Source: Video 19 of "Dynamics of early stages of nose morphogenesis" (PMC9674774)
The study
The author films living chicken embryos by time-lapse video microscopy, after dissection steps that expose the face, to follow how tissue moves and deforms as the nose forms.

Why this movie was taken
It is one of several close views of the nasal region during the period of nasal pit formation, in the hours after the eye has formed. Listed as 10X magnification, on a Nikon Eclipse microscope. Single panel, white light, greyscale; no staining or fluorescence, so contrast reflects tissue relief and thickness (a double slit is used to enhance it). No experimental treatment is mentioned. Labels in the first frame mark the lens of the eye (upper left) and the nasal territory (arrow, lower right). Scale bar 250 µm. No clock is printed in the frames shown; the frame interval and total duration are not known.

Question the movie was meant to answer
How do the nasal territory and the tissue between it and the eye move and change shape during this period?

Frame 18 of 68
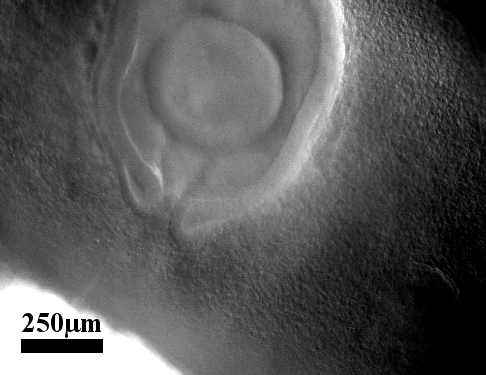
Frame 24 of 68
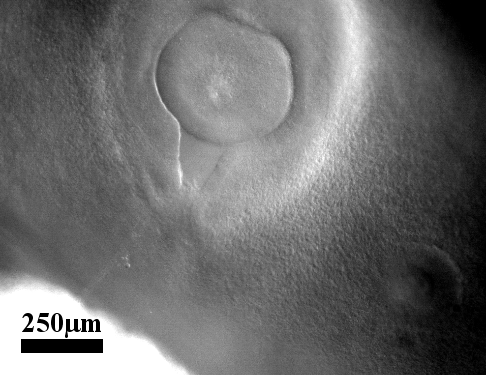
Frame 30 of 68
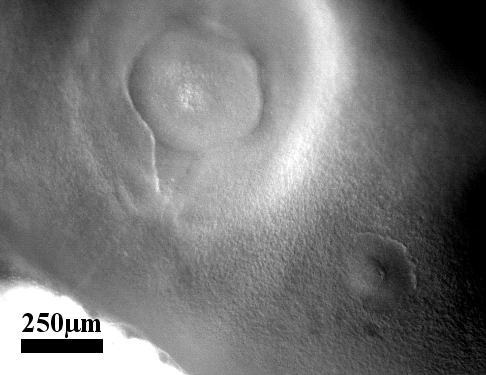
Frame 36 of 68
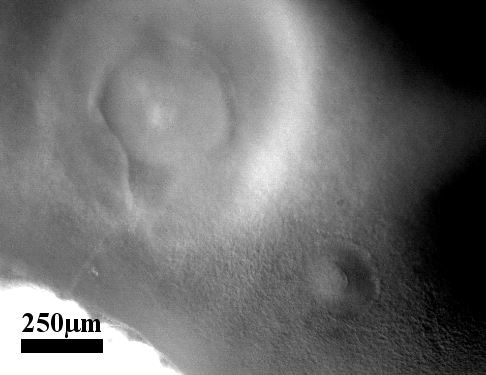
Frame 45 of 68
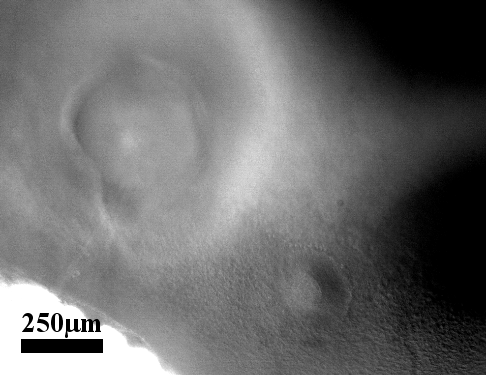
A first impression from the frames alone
The eye–nose strip shortens by about 20% while the pit keeps its width and no fold appears. My tracking notes give an eye–nose spacing of about 915 µm to frame 18, falling to 725 µm by frame 45 and then flat. The pit stays about 210–220 µm wide while readable, lens width hardly changes, and up to frame 30 the skin beyond the pit travels with it. A rigid flat sheet would have to tilt by roughly 38° to lose this much length, and a pit in the same plane should then narrow along that axis. This makes local compaction or cell rearrangement worth considering. A smaller head rotation would suffice if the nose lies deeper than the eye or the strip already slopes, and the parallel loss of lens–fissure distance supports some turning. The fastest closure (about frames 24–28) also coincides with a change of focus.

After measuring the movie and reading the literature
Eye-to-nostril skin shortens as nose pit forms
In this chick embryo the skin between the eye and the forming nostril shortens by about a quarter, as the source paper already reports in general, but the pit and the forehead skin shrink too, so head tilt alone is unlikely and the cause is untested.

As the chick nasal pit appears, skin between eye and pit shortens. The first reader asked whether a strip compacts while the pit keeps its width, or the head merely turns. True surface length, depth and cell outlines cannot be obtained from these files, so the cause is untested.

The shortening is real. Tracked eye rim to pit distance falls from 468 µm at frame 18 to 384 at frame 30 and 351 at frame 45, then nearly levels off: 25%, more than first reported. It passes smoothly through the focus dip, and synthetic rigid motion with shading or blur gives no false strain.

Constant pit width is not supported. Texture on opposite rims approaches from 230 to 184 µm, and the lens narrows by 11%.

Tilt alone is unlikely in this embryo. A rigid patch seen from above keeps full length along its rotation axis, whereas the strip ends at 0.83 × 0.70 (0.81 × 0.70). This assumes near-orthographic viewing. Tilt may still supply much of the eye–nose component before frame 30: a one-axis squeeze then matches the texture almost as well, and the early pit strain permits it. Some local patches, 15–19%, also keep full length in one direction. From frames 30 to 45 shrinkage is nearly equal in both directions (0.91 × 0.88).

Shrinkage is not confined to the strip here. Between frames 18 and 30 forehead falls to 0.675 of its area and strip to 0.72; by frame 45 the strip has lost more (0.57 v 0.62).

Other embryos limit this. The strip shortens in 3 of 3 and shrinks in both directions in 2 of 3; Video 18 is one-axis, so tilt suffices there. The forehead clearly shrinks in both directions in only 1 of 3, and in all 3 the strip loses more area than the forehead, which favours the paper's local contraction. Embryos have the amnion removed and no culture medium, so passive retraction remains a serious rival.

The source paper already reports the contraction, in 10 of 10 embryos, with displacement profiles and strain maps in Figs 9 and 10 and a caption naming it in this movie. Its plotted example reaches about 6% and relaxes. I found no tilt test or comparison region in what I read. What is left is a caution: some of the contraction in this embryo extends to the forehead, and its origin is open. Searches found related placode mechanics but no report of such shrinkage.

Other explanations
1) Rigid head rotation alone: needs larger stretch ≥ 1. Fails in 3 of 4 embryos for the strip, passes in 1 (Video 18). About 8% as sole cause here; about 70% as a contributor.
2) Passive or preparation-linked shrinkage (amnion torn off, PBS without culture medium; or fall in brain-vesicle pressure): fits the wide extent and lack of re-extension here. Against: distances flat for at least 8 frames first. Not testable. About 40% as a substantial share.
3) Contraction concentrated in the oculo-nasal strip (the paper's view): supported by greater area loss in strip than forehead in 3 of 3 other embryos and here by frame 45; against, forehead loss is greater here at frame 30 (0.675 v 0.718). About 25% as the main cause; 55% as a superimposed part.
4) Focus, shading, zoom or tracking artefact: rigid controls return 1.00 and regions differ, so one zoom does not explain it. About 7%.
Cell constriction v rearrangement v folding below resolution: not distinguishable.

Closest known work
PMC9674774 (source; opened, passages, Figs 7, 9, 10): nearest. Same movement, same contraction reading, strain maps. Left as new: the size in this embryo (25%, plateau), forehead shrinkage beside it, and the both-directions test against tilt.
PMC5561127 (opened, passages): zebrafish olfactory placode; active convergence, passive lateral movement, eye traction or shear proposed. Same theme; different species and tissue movement.
PMC4736041 (opened, passages): chick olfactory pit invagination needs BMP-dependent apical constriction, measured in sections. Concerns the pit, not strip or forehead.
PMC4784948 and PMC13478634 (listing only, not opened): placode canopy contraction; zebrafish nostril opening.

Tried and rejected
Dense optical flow dropped for NCC template tracking: first run printed nothing, and motion of about 8 px per frame is large for it. Fits behind the eye and below the fissure after frame 30 rejected (stretch 0.29–0.49, residuals to 5.8 px, tracks at frame edge); below-fissure early fits also noisy. Lens interior fits have residuals of 2–4 px, so width was taken from its edges. Video 20 fits rejected (residuals mostly 2–14 px). Cell size or number not measurable because focus changes the texture. My first draft's claim that shrinkage is broader than the paper describes was narrowed: in 3 of 3 other embryos the strip lost more area than the forehead.

